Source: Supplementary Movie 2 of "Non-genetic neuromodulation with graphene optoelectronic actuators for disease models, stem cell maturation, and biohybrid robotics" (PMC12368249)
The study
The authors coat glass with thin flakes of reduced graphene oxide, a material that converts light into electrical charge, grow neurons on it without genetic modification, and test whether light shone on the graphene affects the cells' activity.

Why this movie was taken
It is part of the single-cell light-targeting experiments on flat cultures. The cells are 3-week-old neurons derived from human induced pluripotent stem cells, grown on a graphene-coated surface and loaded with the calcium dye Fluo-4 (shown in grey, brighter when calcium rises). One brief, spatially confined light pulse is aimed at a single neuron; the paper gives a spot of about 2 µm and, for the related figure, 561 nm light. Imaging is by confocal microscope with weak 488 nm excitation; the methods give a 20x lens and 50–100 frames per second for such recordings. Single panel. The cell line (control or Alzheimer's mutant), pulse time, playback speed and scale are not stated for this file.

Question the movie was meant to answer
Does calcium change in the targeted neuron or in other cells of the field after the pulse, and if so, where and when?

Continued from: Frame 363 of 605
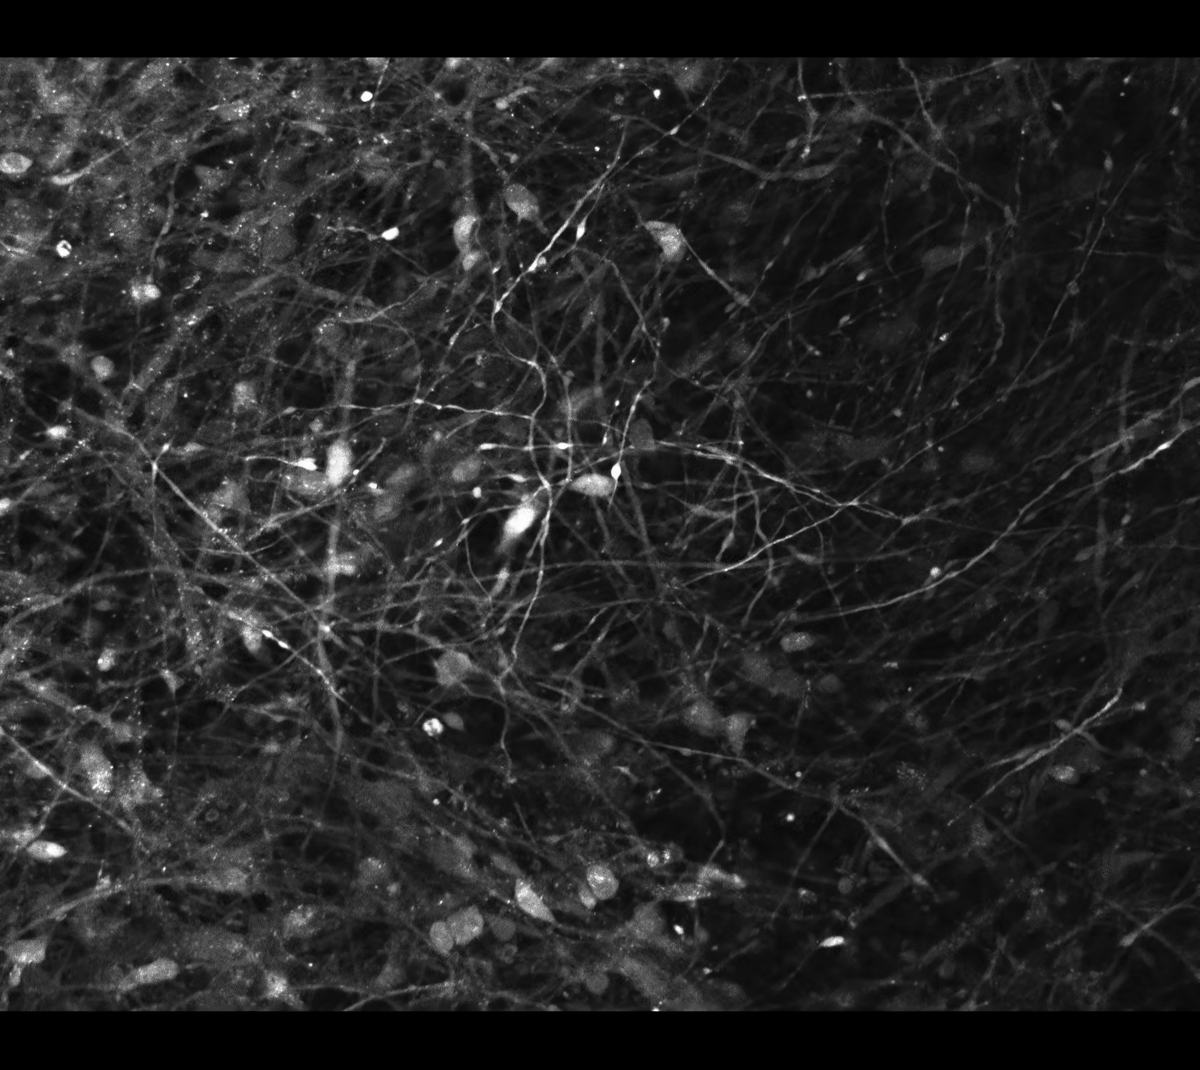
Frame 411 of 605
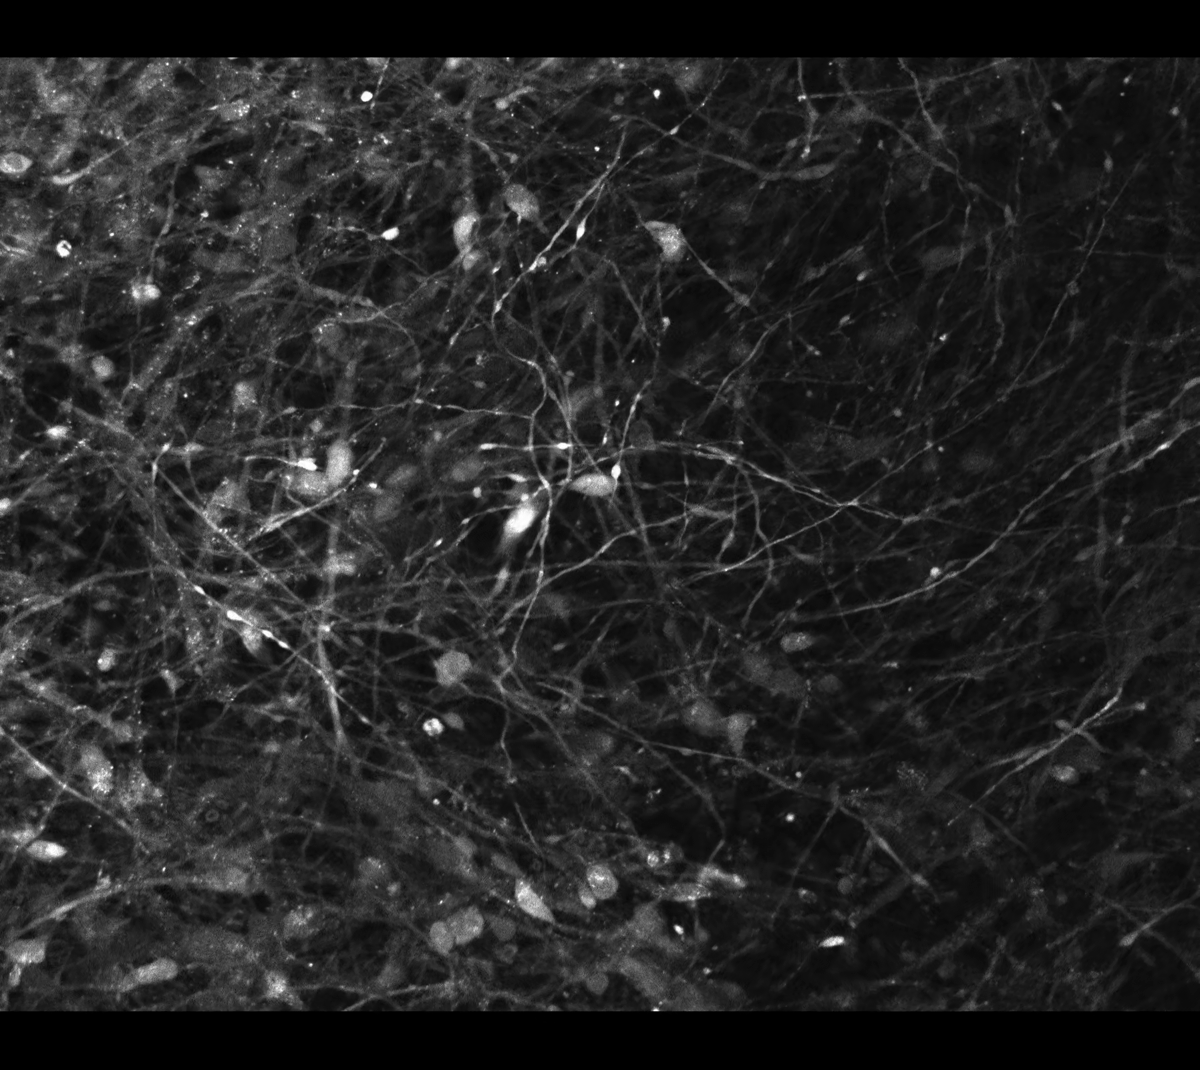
Calcium is being cleared from much of the territory, but a few cells and fibres at the edge still pass the rise on. The late fibre near the bipolar cell's lower process now also fills back towards the periphery, with bright varicosities along a stretch dim at frame 363. Having advanced both ways from its first lit segment, it fits regenerative release or local entry better than a spike arriving from one end. Another thin fibre, inside the old zone, does the same on a smaller scale: a short stretch lights at about frame 391 and extends both ways by 411.

Cell bodies are recruited too. The faint soma beside the bipolar soma climbs to a peak by about frame 390, and the round soma beyond the lower rim, which had been creeping upward, now brightens clearly. One tapered soma starts a slow rise while the other two do not. Contact, or transmitter released locally, may have triggered these cells long after the front passed. Meanwhile the bipolar soma and its upper process keep fading, and the late-responding soma is back at baseline. The first two central somata remain loaded, whereas the third has lost most of its rise.

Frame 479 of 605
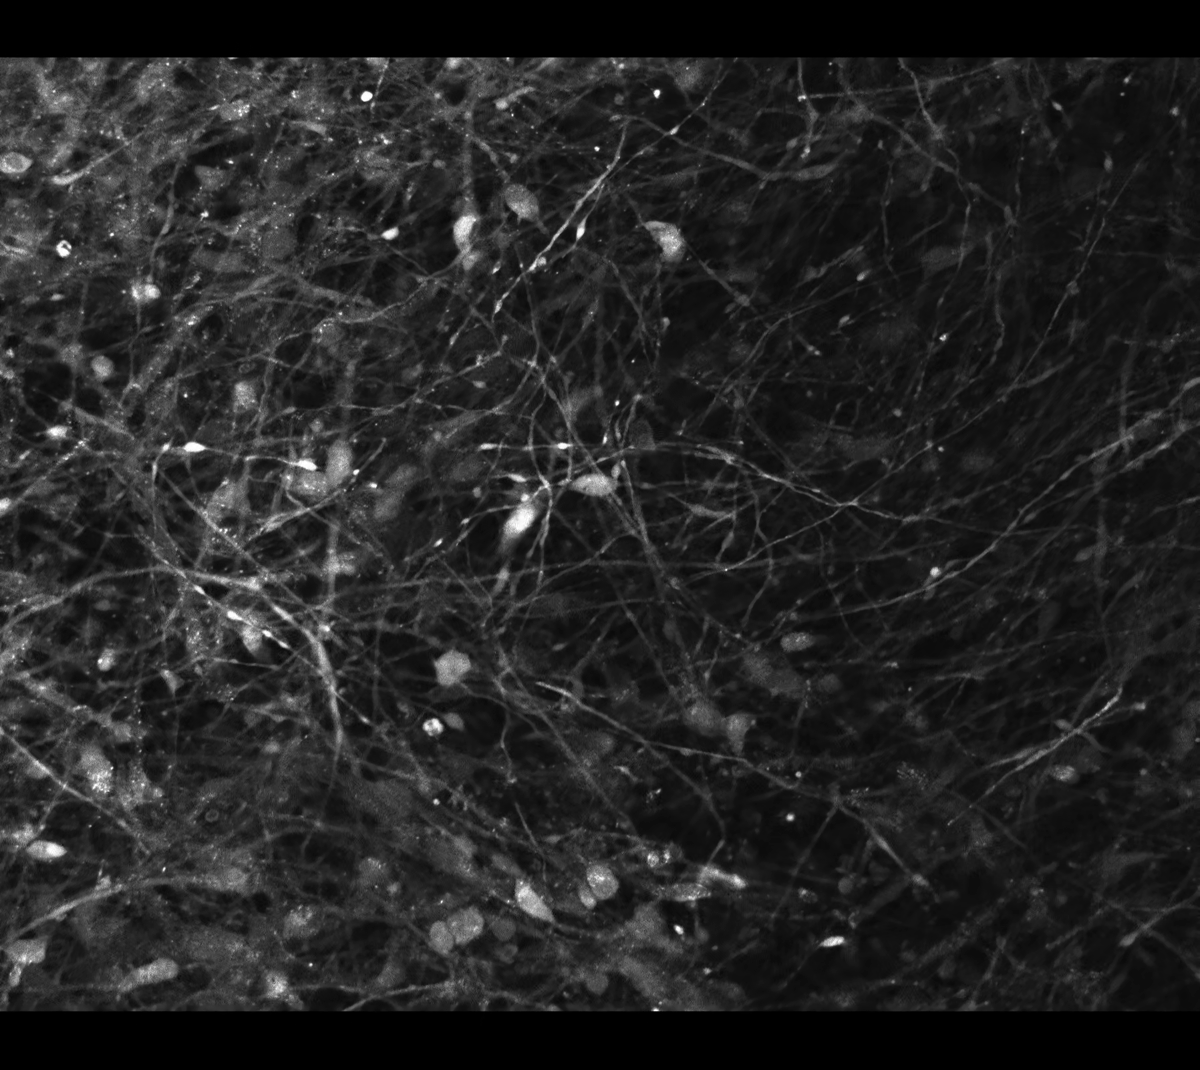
Clearance is gaining in the central network, while the flank and lower rim still host local calcium rises. Many curved central neurites, including those early in the response, dim markedly, and the swelling beside the second central soma steadily loses most of its signal. The first two somata, which flank the onset, stay loaded, whereas other recruited somata have nearly recovered; proximity to the onset therefore predicts persistence better than soma shape, as continuing entry or local damage would.

The round soma beyond the lower rim reaches its peak near frame 463, a slow, late somatic response. One tapered soma also continues its gradual rise while its two neighbours stay flat. Beyond the bipolar flank cell, one varicosity brightens from about frame 455 and is intense by 479. The broad process below that cell's crossing spot also strengthens, with an adjoining oblique bundle, while its soma keeps fading. Such spatial independence favours local store release or channel entry over one spike filling the whole cell. In the old centre, a straight process below the second soma lights by about frame 425 and a thin fibre on the flank side of the centre by 437, so single fibres there can still be re-engaged.

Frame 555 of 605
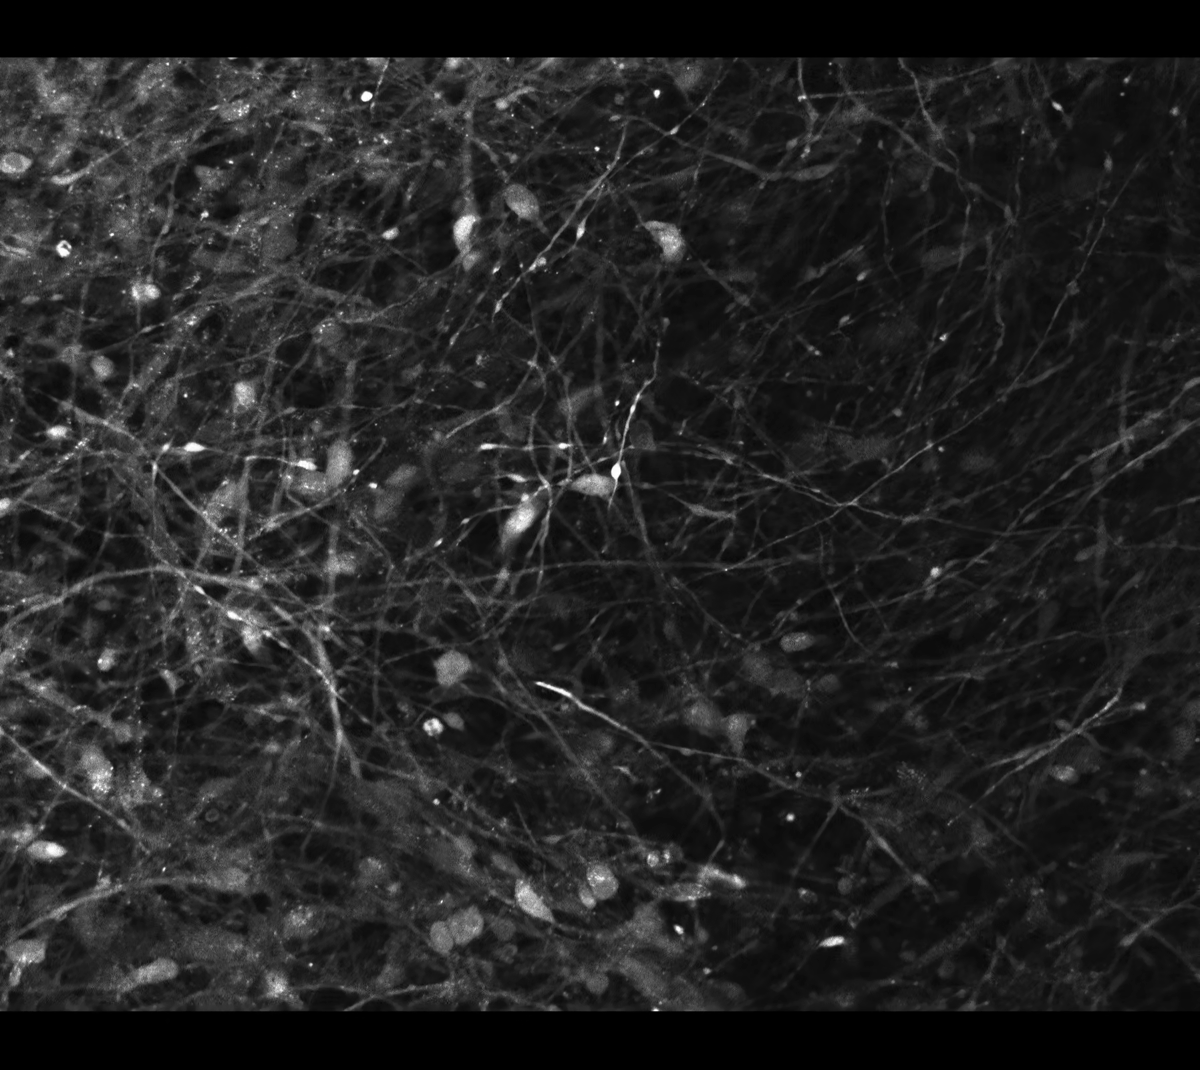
A single neurite in the old centre now generates a fresh calcium rise while the brightest central soma slowly clears. Beside the second central soma, a stretch of this fibre about one soma length from its swelling lights by frame 504. The swelling becomes intense by 517, and the signal also fills outward along the fibre, with a short tail lit beyond the swelling. The rise is too gradual for one spike and stays in this fibre, so it is probably local channel entry or store release spreading along it. The swelling has the same position and shape as the one that lost its signal earlier, so the same compartment has most likely been re-excited, perhaps after its stores refilled.

Beside the round soma at the lower rim, one end of an oblique process climbs to an intense signal by about frame 533, and the process then fills farther out. On the flank, the broad process below the bipolar cell fills farther too.

The brightest central soma dims but keeps well over half of its rise, and its neighbour falls only slightly; the third soma is back at baseline. The round soma now recovers. One tapered soma reaches a plateau about a fifth above its level before its rise, while the other two stay flat.

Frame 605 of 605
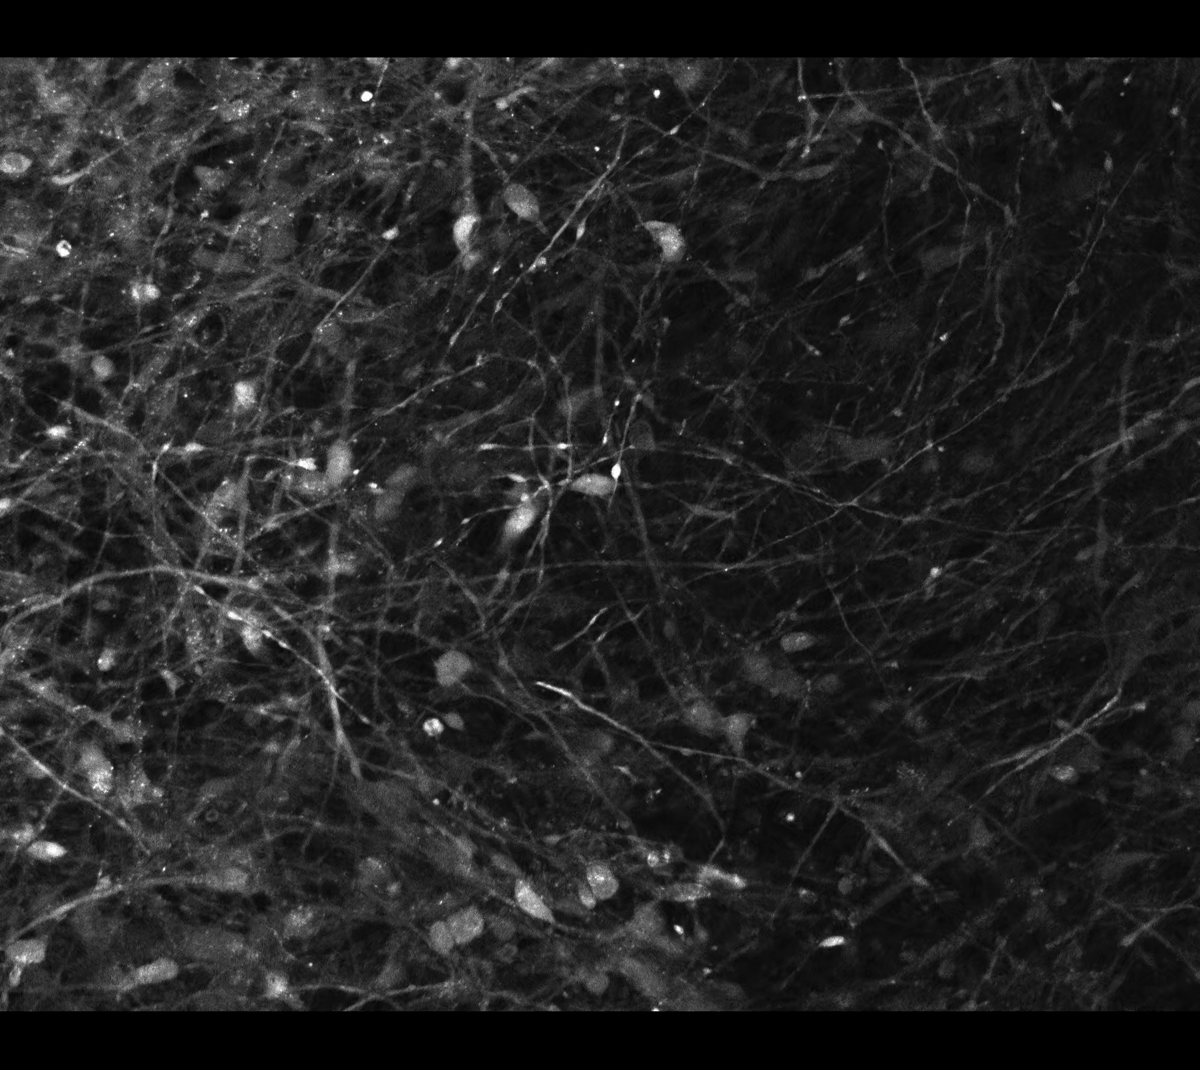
The network ends in uneven recovery, with clearance ahead in most compartments while a few fibres still raise calcium. Beside the second central soma, the re-excited neurite loses signal along its shaft from about frame 572 and breaks into isolated bright spots, yet its swelling stays intense. Calcium is probably trapped, still entering or slowly extruded there. The intense flank varicosity, the oblique process at the lower rim and the round soma also dim.

Meanwhile a thin fibre between the flank and the centre brightens by frame 580 and fills in an arch towards the centre, and short processes at the lower rim emerge from about frame 570. These scattered rises again suggest local release or channel entry.

Recovery depends on distance from the onset. Most compartments two to four soma lengths away are back at baseline, including the third and late-responding somata, whereas the first two somata, beside the onset, keep about half of their rise. Two tapered somata never responded; the third is only beginning to fall from its slow rise. Overall, calcium rose focally, then spread slowly to many cells and fibres; without a visible pulse or an unstimulated control, this movie alone cannot assign the trigger to light on graphene.

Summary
Neurons hold cytosolic calcium low by pumping it out and into stores; channel opening or store release raises it, and Fluo-4 reports the rise. The network stayed at baseline until frame 115. By 117, short segments of several neurites lit at one central crossing, followed by the two adjacent somata. The rise then advanced outward through differently oriented fibres and more somata, slowing so that distance grew roughly with the square root of time, as expected of a diffusing signal such as glutamate or ATP, probably with store release. From about 240 it became selective: a bipolar flank cell responded within frames 245–260, and a single far fibre filled at a steady pace until about 287. Clearance began in places by 209 and gained widely from about 327, but late responses continued: a small body near the tapered somata (317–327), a round soma at the lower rim (peak near 463), one of three tapered somata (about 375–520), and renewed activity in a central neurite (504–555). At 605 the two somata beside the onset kept about half of their rise, while most compartments farther out had recovered.

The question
The movie answers this partly. Calcium clearly changes, and in many cells: frames 1–115 show the quiet baseline, 115–137 the focal onset, 137–243 the slowing spread to neighbouring fibres and somata, 239–363 single fibres, and 605 uneven recovery. The abrupt focal onset is compatible with a confined pulse, but neither the pulse nor the targeted cell is marked, so the targeted neuron's own response cannot be identified, nor its latency measured. Neurites brightened before the first somata. Activation maps in Supplementary Movie 3, labelled WTAD and M233L, show similar slowing rings in both fields, so the pattern is not peculiar to this one. Without light on bare glass or an unilluminated recording, none of these shows that graphene caused the rise, or that synapses carried it.

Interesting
First, the main front crosses separate fibres and decelerates like diffusion. I am fairly confident that an extracellular messenger contributes. A referee comment in the supplements puts the spread at hundreds of micrometres in nearly ten seconds; calcium waves in cultured astrocytes, carried by gap junctions and diffusing ATP, travel at about 9–23 µm/s and also slow (PMC5640625). Apyrase, glutamate antagonists, gap-junction blockers, TTX and a glutamate or ATP sensor would separate the routes.

Second, late rises in individual fibres behave differently. One front kept a steady speed over about five soma lengths, several times faster than the main rim at that time, and others filled both ways from their first lit segment. This points to regenerative store release or sustained channel entry; I am confident of the pattern, unsure of the mechanism. Thapsigargin, IP3- or ryanodine-receptor block and calcium-channel blockers, with voltage imaging, would test it.

Third, recovery depends on distance: compartments two to four soma lengths away mostly return to baseline, while those beside the onset stay loaded. This might reflect continued entry, slow extrusion, or photostress at the illuminated site; confidence in any one is low. In another neuronal culture, excessive laser power saturated the calcium signal in the targeted and nearby cells (PMC6274492). Propidium iodide uptake, longer recording, a pulse-energy series and matched bare-glass pulses would distinguish injury from physiological activation.

